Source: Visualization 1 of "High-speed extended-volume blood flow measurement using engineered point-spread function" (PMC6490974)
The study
The authors track fluorescent beads in 3D in the blood of living, anaesthetised zebrafish embryos, using a cubic phase mask that turns each bead's image into an extended Airy-beam pattern from which depth is calculated.

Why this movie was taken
It shows the raw recording and the positions computed from it. 1 µm fluorescent beads were injected into the common cardinal vein of a 3-days-post-fertilization flk1:GFP embryo (GFP in vessel walls; the bead channel is shown here). The region, near the cloaca, includes the cardinal artery, cardinal vein and several intersegmental vessels. Left: camera image; each bright Airy pattern is one bead, not a cell. Right: 3D plot of bead positions, axes in µm; colours distinguish individual beads, not depth or speed. Recorded at 26.5 frames per second; the caption says real-time. The red clock reads 64.3351 s in the first frame and 64.2595 s in the last, so the first may be a poster frame (unsure).

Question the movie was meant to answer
Where do the beads travel in three dimensions, and how does their motion vary over time and between paths?

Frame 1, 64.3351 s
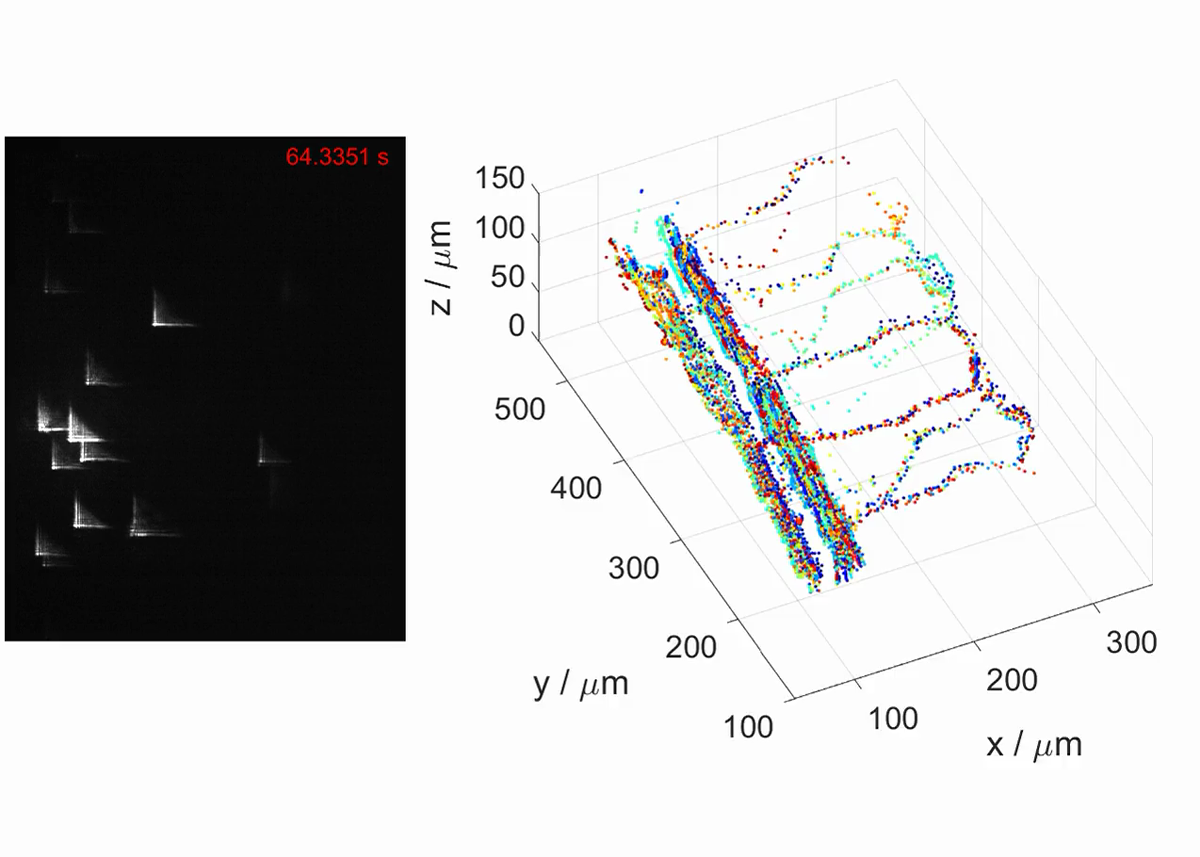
The closed circulation of this 3-day embryo is perfused, and the injected beads have reached both the large trunk vessels and their fine side branches. Normally the heart drives blood tailward through the cardinal artery. Some of it passes up arterial intersegmental vessels between the muscle blocks, along a dorsal connecting vessel, and down venous intersegmental vessels to the cardinal vein, which returns it to the heart. Pulses are strongest in the artery and damped downstream. The 1 µm beads, smaller than red cells, are carried by the blood and report its local motion; at 26.5 frames per second, a heartbeat of roughly 2–3 Hz, typical at this age, can be resolved.

The accumulated positions trace two dense parallel tracts, the axial vessels. The one nearer the side branches is probably the artery, since it normally lies dorsal to the vein. Thin, sparser paths leave it and join at their far ends, fitting narrow intersegmental vessels linked dorsally. Most of the dozen or so beads now visible lie along the axial vessels, with few in the branches, so the trunk appears to carry most of the tracer traffic. This frame probably summarises the whole recording, and cannot by itself show direction, speed or pulsation.

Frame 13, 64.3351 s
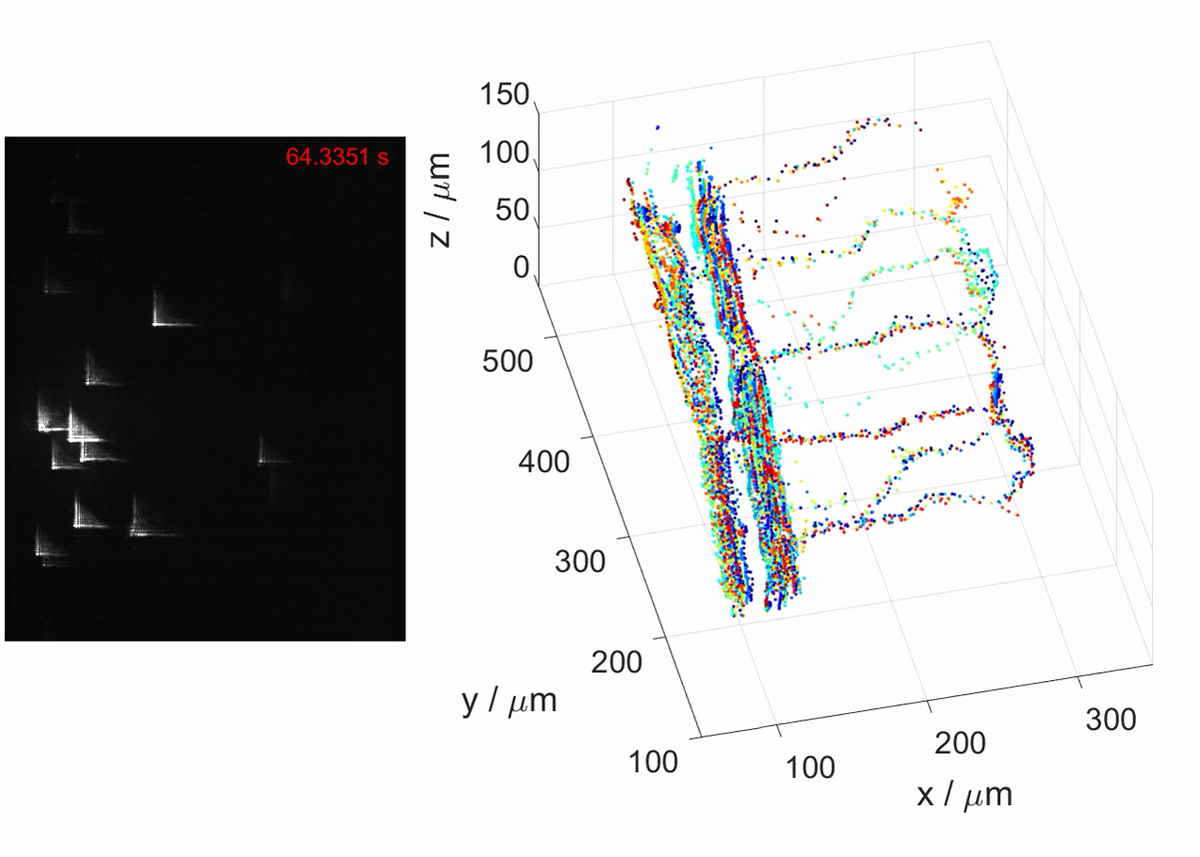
The circulation does not advance over this interval: the clock and every bead image stay fixed while the plotted vessel network turns, so nothing here reports flow, direction or pulse.

The changing viewpoint does clarify the vessels' connections. The two axial vessels stay separated by a nearly bead-free gap, except where one intersegmental path crosses it about midway along the region. That path appears to pass the nearer axial vessel and join the farther one. Because the link persists as the view turns, it is unlikely to be a chance overlap. In zebrafish, venous intersegmental vessels pass beside the artery to drain into the vein, so this is probably one of them. It strengthens the identification of the farther tract as the vein and the nearer as the artery.

The earlier note had the side paths leaving the nearer vessel, but at least this one seems to connect with the other. Neighbouring paths that end at the nearer vessel are probably arterial; bead direction must confirm this.

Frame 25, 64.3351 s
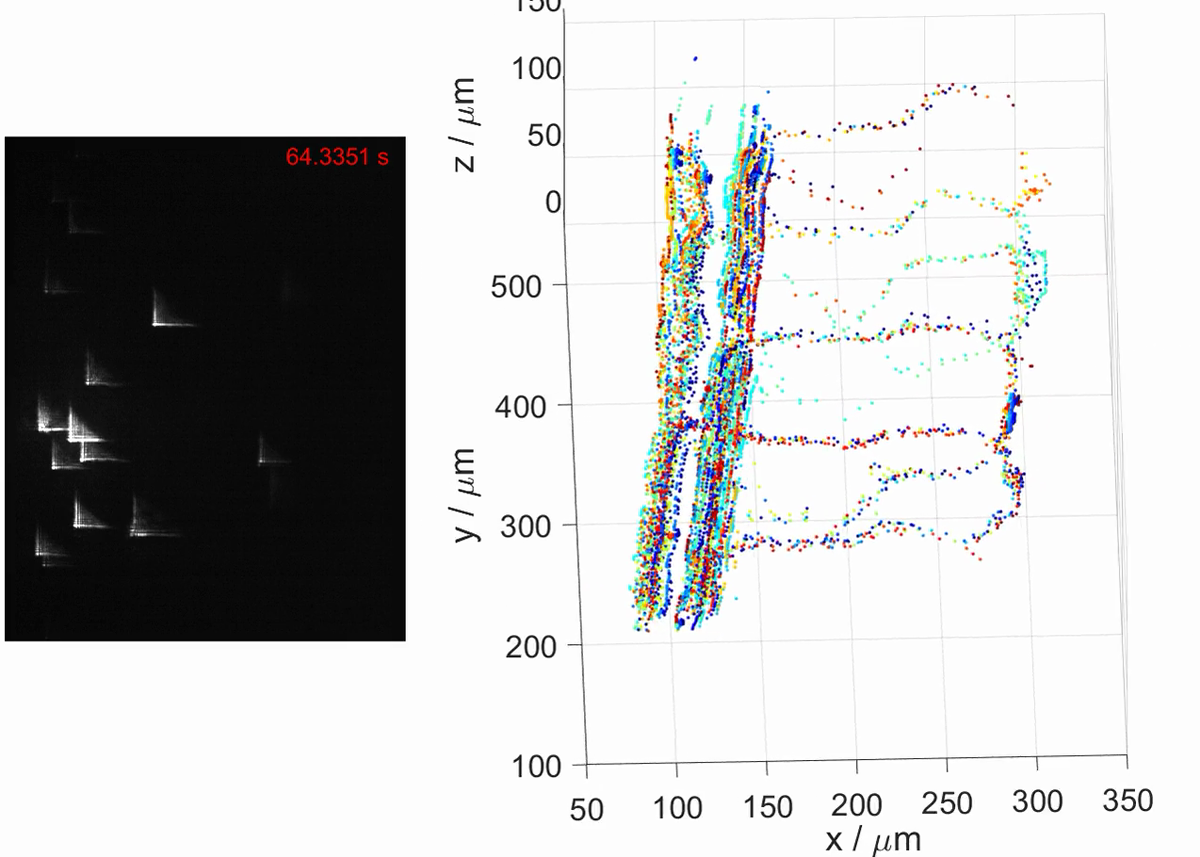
No flow is resolved over this interval: the clock and bead images remain fixed, and only the viewing angle changes. The near side-on view instead shows the vessels' proportions. Each axial vessel's bead tract is a few tens of micrometres across, while the side branches confine beads to paths only several micrometres wide, so red cells would probably pass through them nearly in single file. The main branches repeat roughly every 80–90 µm, fitting one vessel per body segment, and run about 150 µm to the dorsal link. Several bend partway, as expected of vessels following chevron-shaped muscle-block boundaries. Two closely paired paths converge at the dorsal vessel but reach the trunk at separate points, so they may be left and right vessels of the same segment.

A short, crowded group, mostly of one track colour, in the dorsal vessel probably marks one bead that slowed, stalled or oscillated there, because successive positions bunch when motion is slow. The proposed venous connection still crosses the gap between the axial vessels, but only moving beads can establish its direction.

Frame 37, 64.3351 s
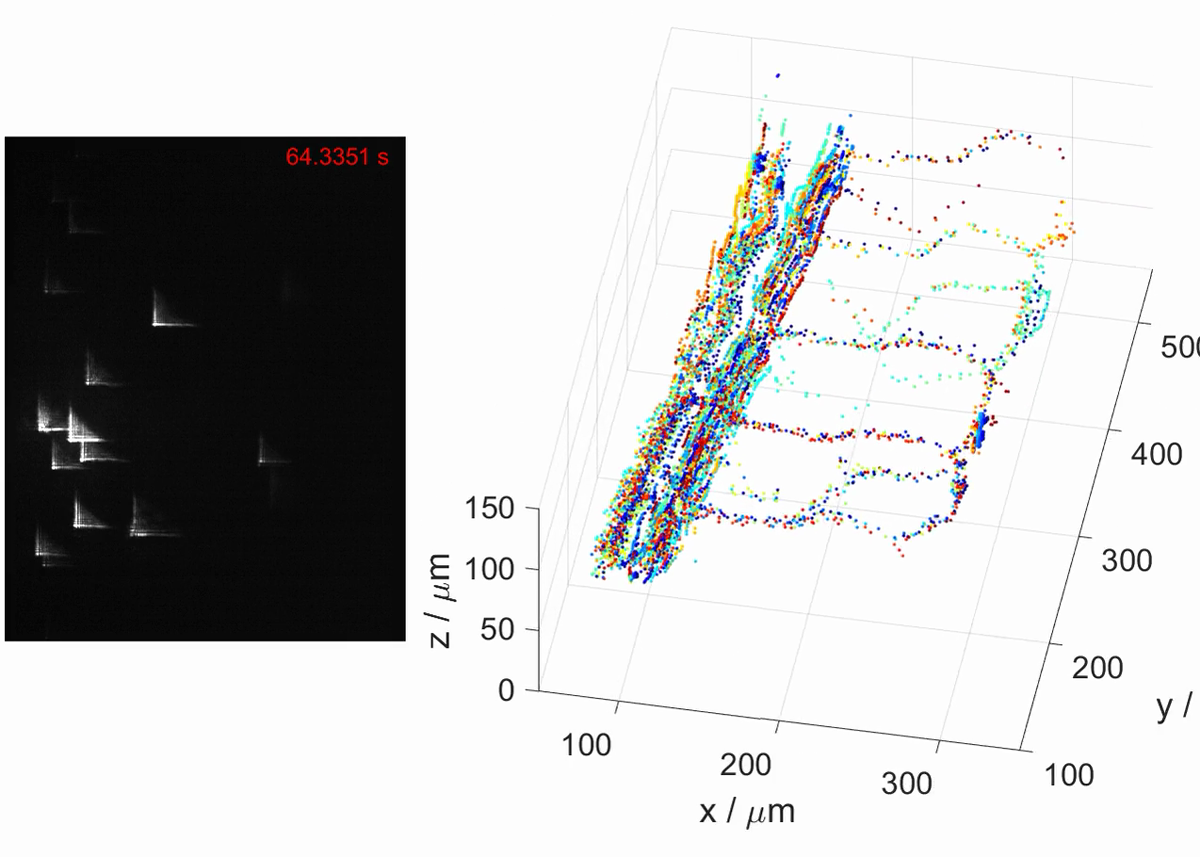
Blood flow is still not being sampled in time: the clock and bead images stay fixed while the finished network tilts, so direction and pulse remain unresolved.

The accumulated tracks do hint at how blood moves within the axial vessels. Many single-bead streaks run side by side along the vessel axis with little apparent crossing, as expected of laminar flow, in which viscosity dominates and neighbouring layers barely mix. Some streaks are almost continuous, including several at the vessel margins, whereas other beads left separated points. At a fixed frame rate, closer spacing means slower travel, so the marginal beads were probably slowed by drag near the endothelium. Pulsation could also bunch positions between heartbeats, and the still plot cannot separate these effects.

The proposed venous link remains visible between the axial vessels, although the oblique view narrows their gap; its drainage direction is still untested.

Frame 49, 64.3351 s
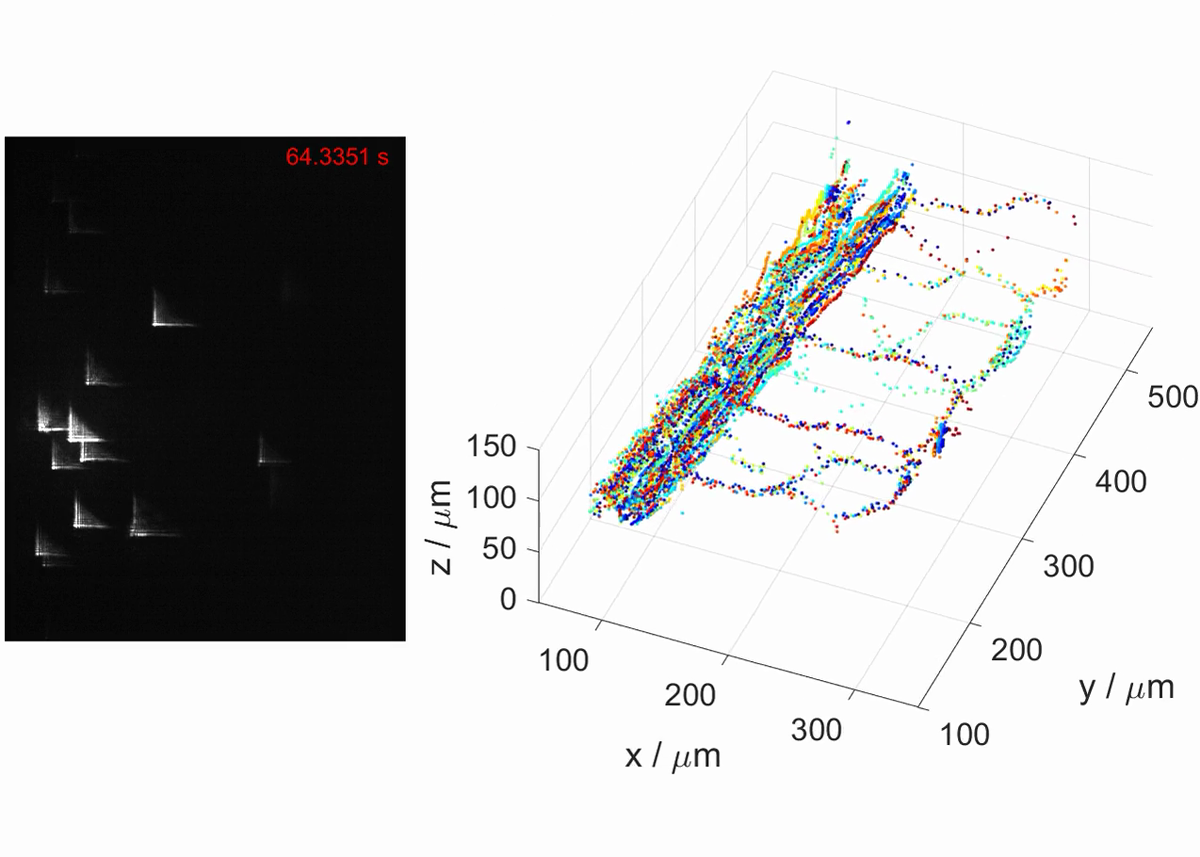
The circulation again shows no change in time: the clock and bead images stay fixed while the finished network turns, so direction and pulse are still untested. The two axial vessels now seem to merge along much of their length, but they have not joined. The oblique view stacks their lumens, each with real depth, in front of one another, and a gap remains toward the far end.

The accumulated tracks also suggest that the intersegmental vessels share the tracer unequally. Some carry dense, many-coloured tracks, so several beads took the same route, whereas others hold a thin scatter dominated by one colour, so perhaps only one or a few beads passed. Where a small vessel leaves a trunk, its share of particles depends on its flow, set largely by calibre and resistance, and on which layer of the parent stream it draws from. The sparse branches are therefore probably less perfused, although few beads and missed detections could give the same pattern.

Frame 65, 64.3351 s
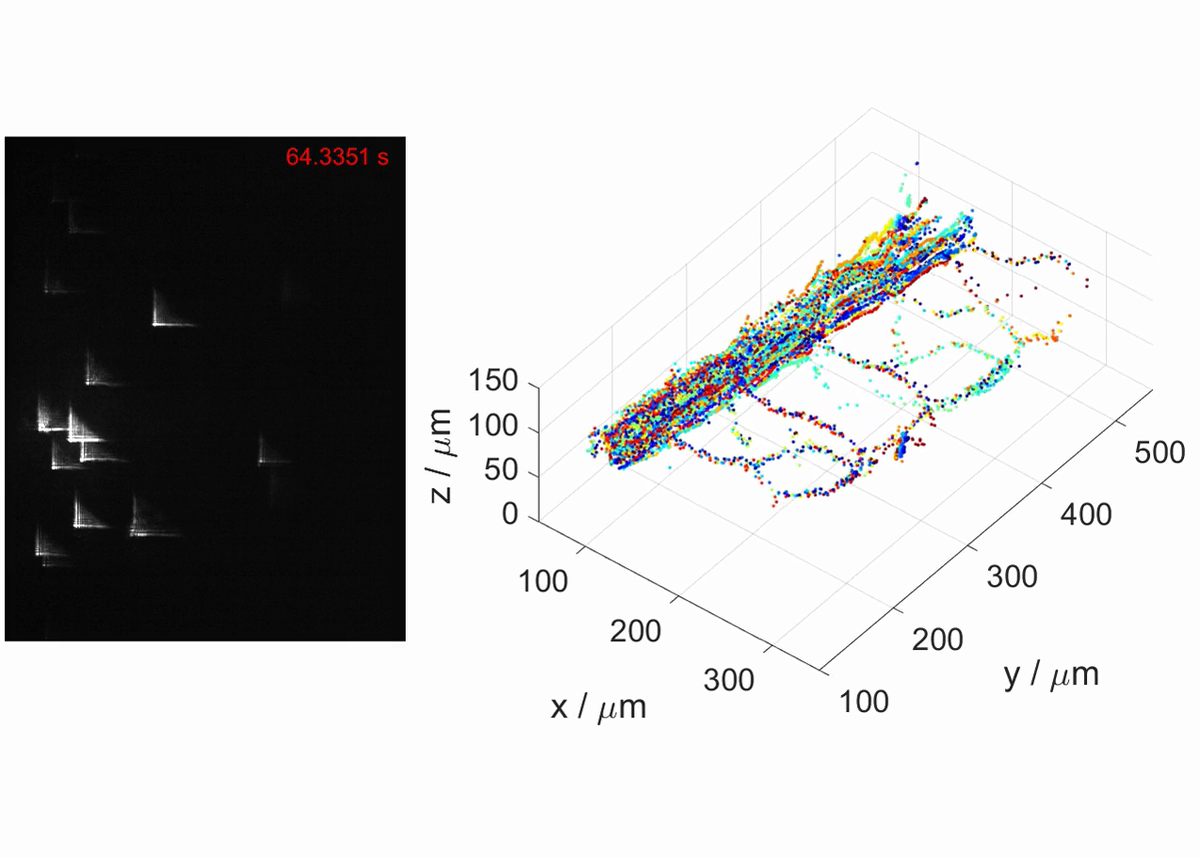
The circulation still shows no change in time: the bead images and clock stay fixed while the finished network tilts further, so flow direction and pulse remain untested. The axial vessels now overlap almost completely, but only in projection.

Two intersegmental paths cross and rejoin at the dorsal vessel in this view, enclosing what looks like a small loop. A single vessel forking partway would give this picture, but a sparse trail of beads carries the inner path on toward the trunk by itself, and the earlier side-on view showed it reaching the trunk apart from the outer path. The loop is therefore more likely two separate vessels overlapping in projection, perhaps left and right partners of one segment. Both hold beads of several track colours, so each was probably used repeatedly. If they share their dorsal end, blood could still be redistributed there when one slows or is briefly blocked by a cell.

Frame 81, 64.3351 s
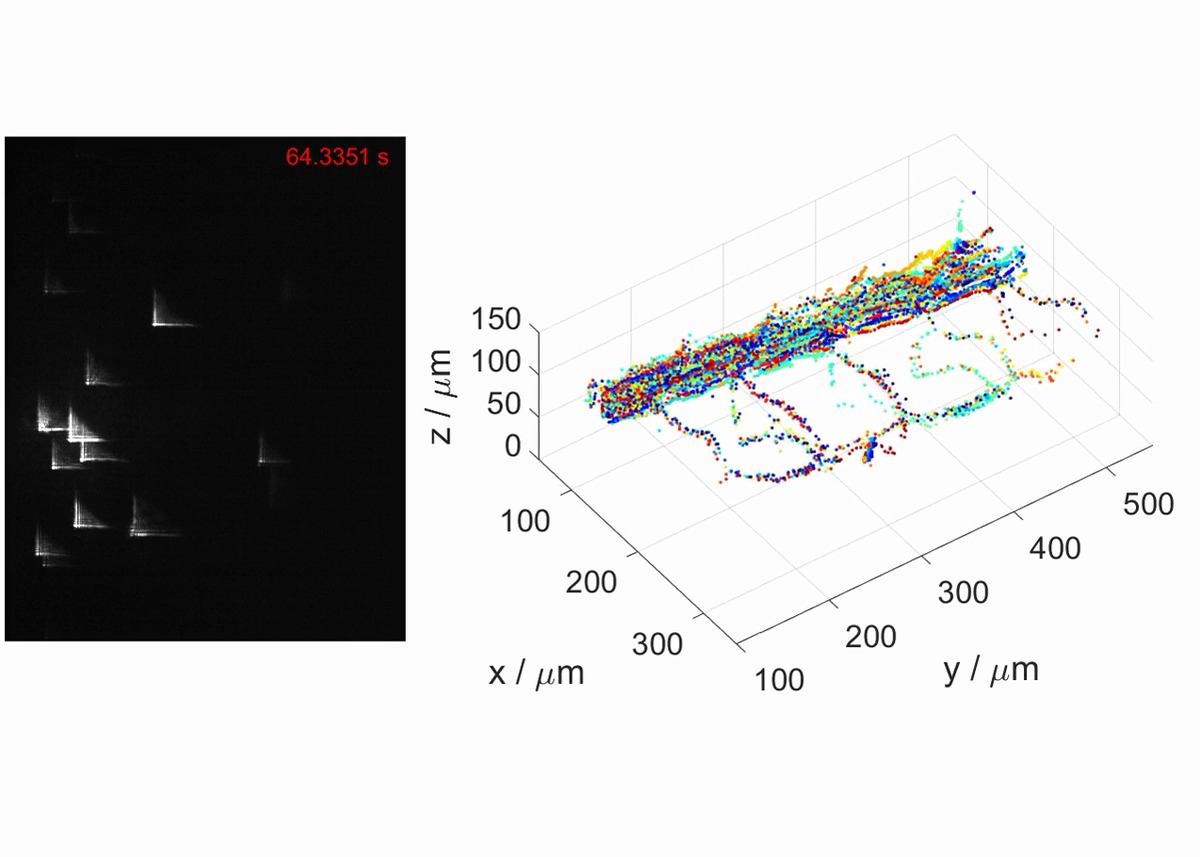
The intersegmental network looks more like separate parallel routes than a vessel splitting in two. As the view turns, the apparent fork opens: the inner arm draws away from the outer vessel, leaving a gap where they seemed to join, and lines up instead with a sparse bead path rising toward the axial vessels. The loop was therefore probably an overlap in projection.

The two routes could be left and right intersegmental vessels of one segment, which in zebrafish lie on either side of the midline and meet dorsal vessels that become cross-connected. They still appear to converge at the dorsal vessel here, so blood could probably redistribute between them there rather than through a mid-vessel branch. The broken bead trail leaves the inner route's trunk connection uncertain.

The clock and bead images remain fixed, so flow direction and pulse are still untested.

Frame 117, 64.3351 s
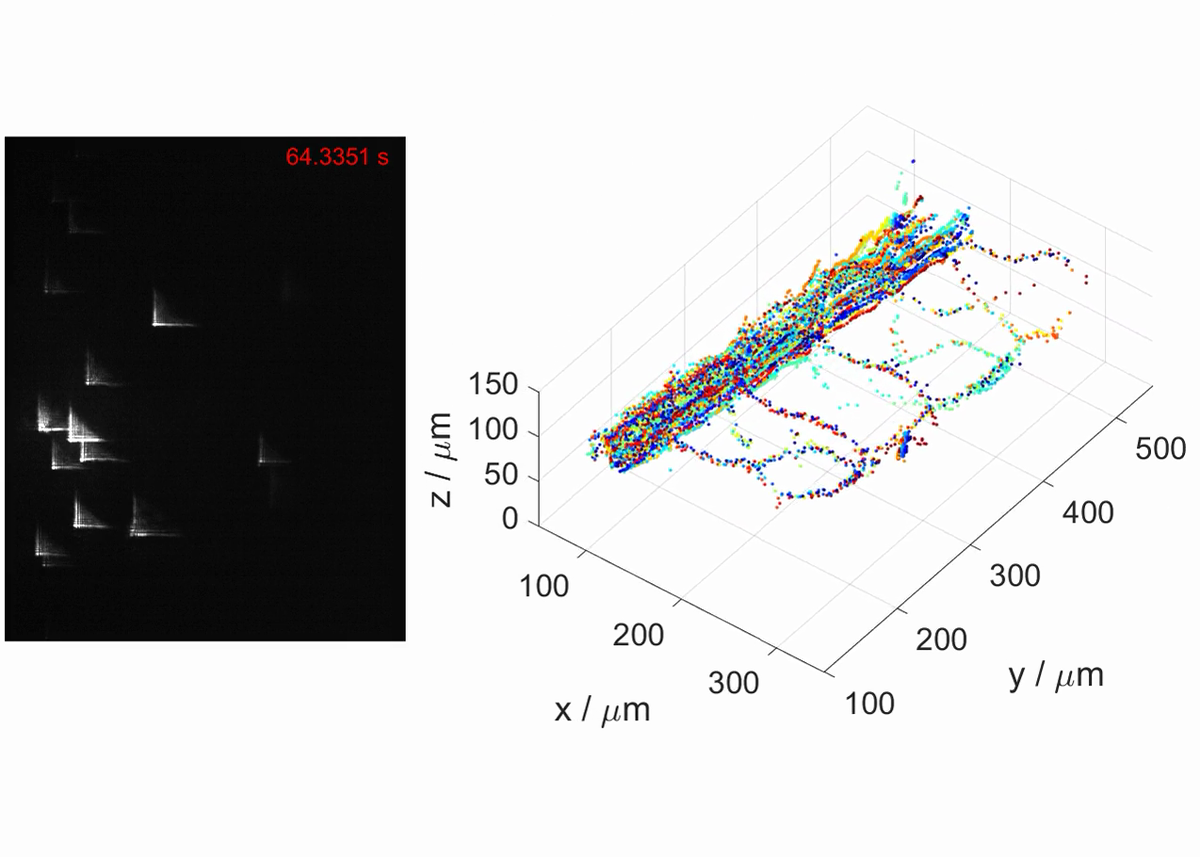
No blood movement is sampled here, because the clock and bead images stay fixed while the plot turns.

The new angles support two separate intersegmental routes that meet only near the dorsal vessel. The inner route and its neighbour, which had drawn apart, again appear to touch and enclose a loop. A real mid-vessel junction should hold at every angle, although missed bead positions could exaggerate the gap. Their meeting at the dorsal vessel persists throughout, so blood probably can pass between them there.

The dense bead group beside the dorsal vessel also keeps its place and stays stretched along the depth axis. It contains more than one track colour, yet the camera image holds a single bead at that place, so one bead that stayed there and was relabelled is likelier than several. It may have stuck to the endothelium, and some of the stretch is then probably depth error on a nearly stationary bead; successive beads using the same slow pocket remain possible.

